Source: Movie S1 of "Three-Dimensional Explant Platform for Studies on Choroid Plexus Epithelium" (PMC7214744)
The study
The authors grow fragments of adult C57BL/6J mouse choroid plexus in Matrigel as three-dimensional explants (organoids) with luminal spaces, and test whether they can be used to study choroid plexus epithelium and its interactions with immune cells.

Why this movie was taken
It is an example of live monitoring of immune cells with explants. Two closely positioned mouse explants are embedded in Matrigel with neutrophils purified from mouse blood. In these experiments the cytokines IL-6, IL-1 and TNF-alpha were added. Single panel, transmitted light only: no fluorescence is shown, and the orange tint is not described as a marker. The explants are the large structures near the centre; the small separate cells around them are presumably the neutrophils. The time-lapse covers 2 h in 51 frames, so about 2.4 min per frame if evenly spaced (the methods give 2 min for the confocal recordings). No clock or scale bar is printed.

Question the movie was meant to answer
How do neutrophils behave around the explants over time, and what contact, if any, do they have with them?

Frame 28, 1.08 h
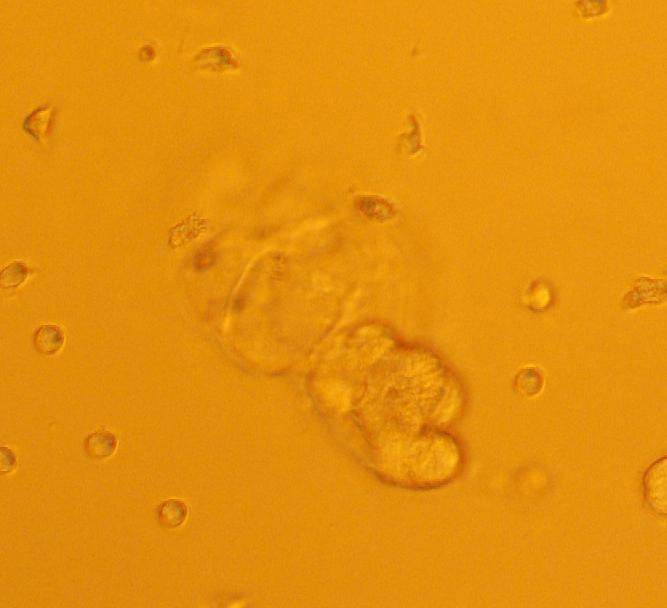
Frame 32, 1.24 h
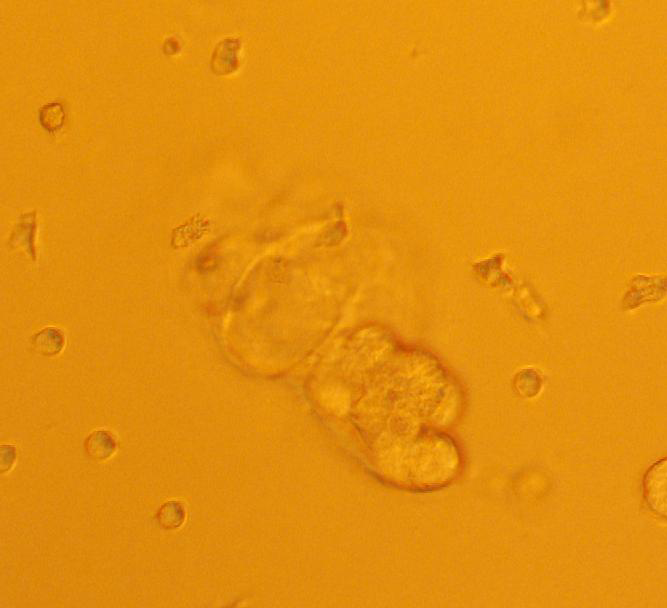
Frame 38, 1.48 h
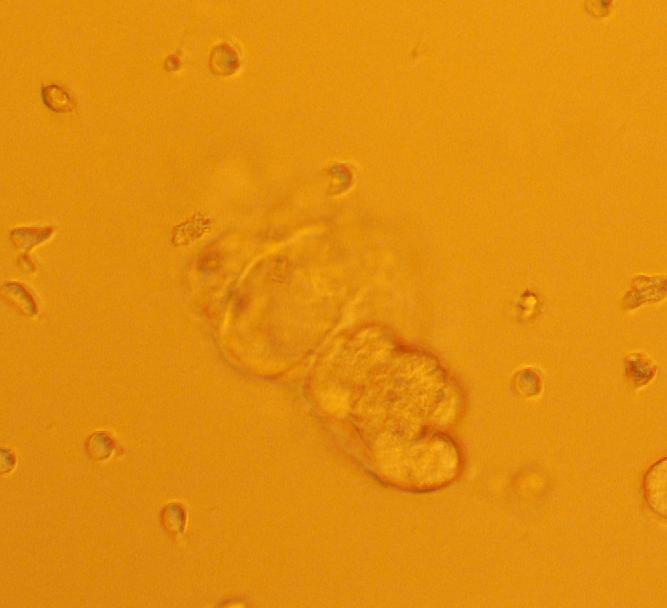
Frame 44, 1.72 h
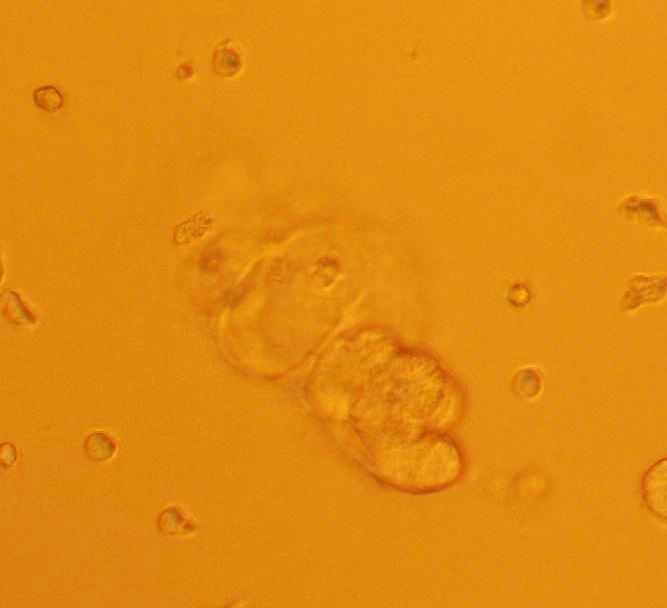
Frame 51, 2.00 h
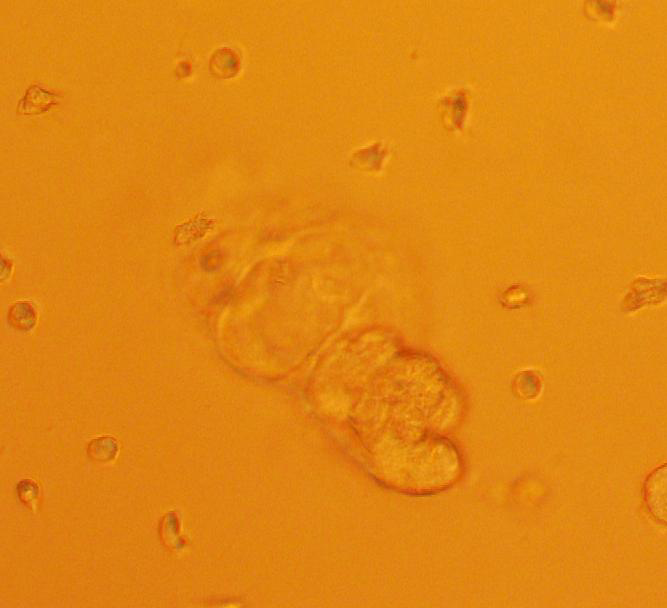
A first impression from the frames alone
A neutrophil looks in focus within the large explant's outline, a candidate for brief entry that the notes leaned against. Frames: the visitor overlaps the fold at 1.60 h. At 1.68-1.72 h it lies well inside the outline with a crisp, compact, curved edge, then goes back out over the fold at 1.76 h. In those frames the explant's lower rim and the seam facing the compact explant are also fairly crisp. Inference: if the crisp rim marks the explant's equator, a cell equally sharp inside it would lie at a similar depth, in the lumen or wall rather than above or below. The notes favoured over- or under-crawling because crossing was fast and no gap opened, but the blurred far rim shows the explant is tilted or uneven in depth, and the objective may have a large depth of field. Established: neutrophils can cross epithelia with little visible disturbance, but entry and exit within about 10 min would be notably fast and reversible.

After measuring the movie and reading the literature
Neutrophil crosses explant outline; entry not shown
One wandering immune cell twice appears in sharp focus within the outline of a piece of cultured choroid plexus and soon leaves, but the film cannot show its depth, free cells outside look just as sharp, and the likeliest reading is that it passed over or under the tissue, as the authors themselves say.

The test that would decide this, optical sections with a membrane or lumen marker, cannot be run on a single-plane transmitted-light movie, so the cell's depth is inferred. The count is one neutrophil making two excursions over one explant in one movie.

What is seen: the neutrophil crosses the bright fold of the large explant, lies inside its projected outline in frames 43 and 44, and is back over the fold in frame 45. It is well above background, with gradients of 7.9 and 7.1 against 2.6-3.7 at the same places without it. No splice or focus jump was found. An earlier excursion, frames 32-35, looks similar.

The reader argued that a cell as sharp as the rim may be level with it and inside. In a noise-corrected focus index, blurred objects score 0.46-0.70 (7 measurements), free in-focus cells 0.91-1.08 (8 measurements, 6 cells), and the visitor 1.05 and 0.97. The measurable rim, fold and seam score 0.64-0.81. The cell therefore resembles the free neutrophils more than the rim, and the premise of equal sharpness fails. A wall may be softer by nature, so this does not disprove entry.

Three results go against the simplest reading. The visitor scores on average higher inside than outside: 0.94-1.04 in four interior frames against 0.80-1.00 in ten outside frames once background is removed, and pasting outside images of the cell onto the explant reproduces only part of the rise. It thus changes depth or shape there, as crawling over a curved surface or entry would both allow. In the first excursion it paused at the fold, with a 6.3 pixel step, and the fold there changed more than distant walls between frames 30 and 38. In the excursion in question there was no stall (28-49 pixel steps into frames 41-45) and the wall changed no more than elsewhere.

The source paper already describes this behaviour: one neutrophil repeatedly "investigates" the explants without transmigrating. Figure 6D gives about 0.07 neutrophils per explant after 24 hours. How depth was checked in this movie is not stated. Figures 3, 5, 7 and S1 do not show this event. Neutrophils can cross choroid plexus papilloma layers in filter assays (PMC3663685); I found no report of entry and exit within minutes.

I commit to passage above or below the explant, about 80%. An outer groove takes about 12% and brief entry about 7%. The side, the contact and the cause of leaving are untested, and nothing new in biology remains.

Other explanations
1. Brief true entry into wall or lumen and exit: about 7%. For: crisp inside the outline in 4 frames; higher focus index inside; pause and wall change at crossing 1; neutrophils can cross choroid plexus epithelium (PMC3663685). Against: no stall and no unusual wall change in crossing 2, the excursion in question; two quick exits; authors' statement; low endpoint count.
2. Cell in an outer groove or cleft of the folded explant, outside the epithelium: about 12%. For: bright fold crossed in both excursions, pause at the fold in the first; cultured explants can be lobed (Figure 5A). Against: f43-44 lie well beyond the fold; not resolvable in one plane.
3. Splice, focus jump or moving debris: <1%. Against: continuous track, steps <=49 px, no global jump. The static square mark near (279,270) is a separate object.
4. Swap of two neutrophils: low; no second candidate found near the track in f41-46.

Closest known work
Nearest: PMC7214744 (the source, opened). Same cell and behaviour, read as investigation without transmigration. Left over here: only the focus index, track and wall measurements; no new biology.
PMC3663685 (passages opened): human PMNs cross choroid plexus papilloma layers by paracellular and transcellular routes in a 4 h filter assay; no entry and exit within minutes in the passages read.
PMC9802210 (passages opened): intravital imaging of neutrophils moving into mouse colon lumen; no return across epithelium in the passages read.
PMC8450338 (opened; passages did not bear on this): gastric organoids with dendritic cells.
PMC9239269 (abstract only): neutrophil and enteroid monolayer co-culture. PMC3560101 (abstract only): inverted choroid plexus culture for leukocyte crossing.
8 searches found no report of reversible entry into an organoid; limited search.

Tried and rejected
Contrast-dependent gradient comparison of cell and rim: replaced by the band-ratio index. First control coordinates for free and blurred cells missed their targets; corrected in a check. Background-removed index in f41-42 (1.11, 1.13) is not relied on, because the cell mask there is small or split and residual fold edges remain. Far-rim and low compact-edge values are at the noise floor. Free-cell patches were not usable for registration because the cells move or change shape. My first statement 'no pause at the border' held only for excursion 2 and is withdrawn for excursion 1; 'wall does not move' likewise. The rim may be intrinsically softer than a granular cell, so the rim comparison removes an argument for entry and does not disprove it.

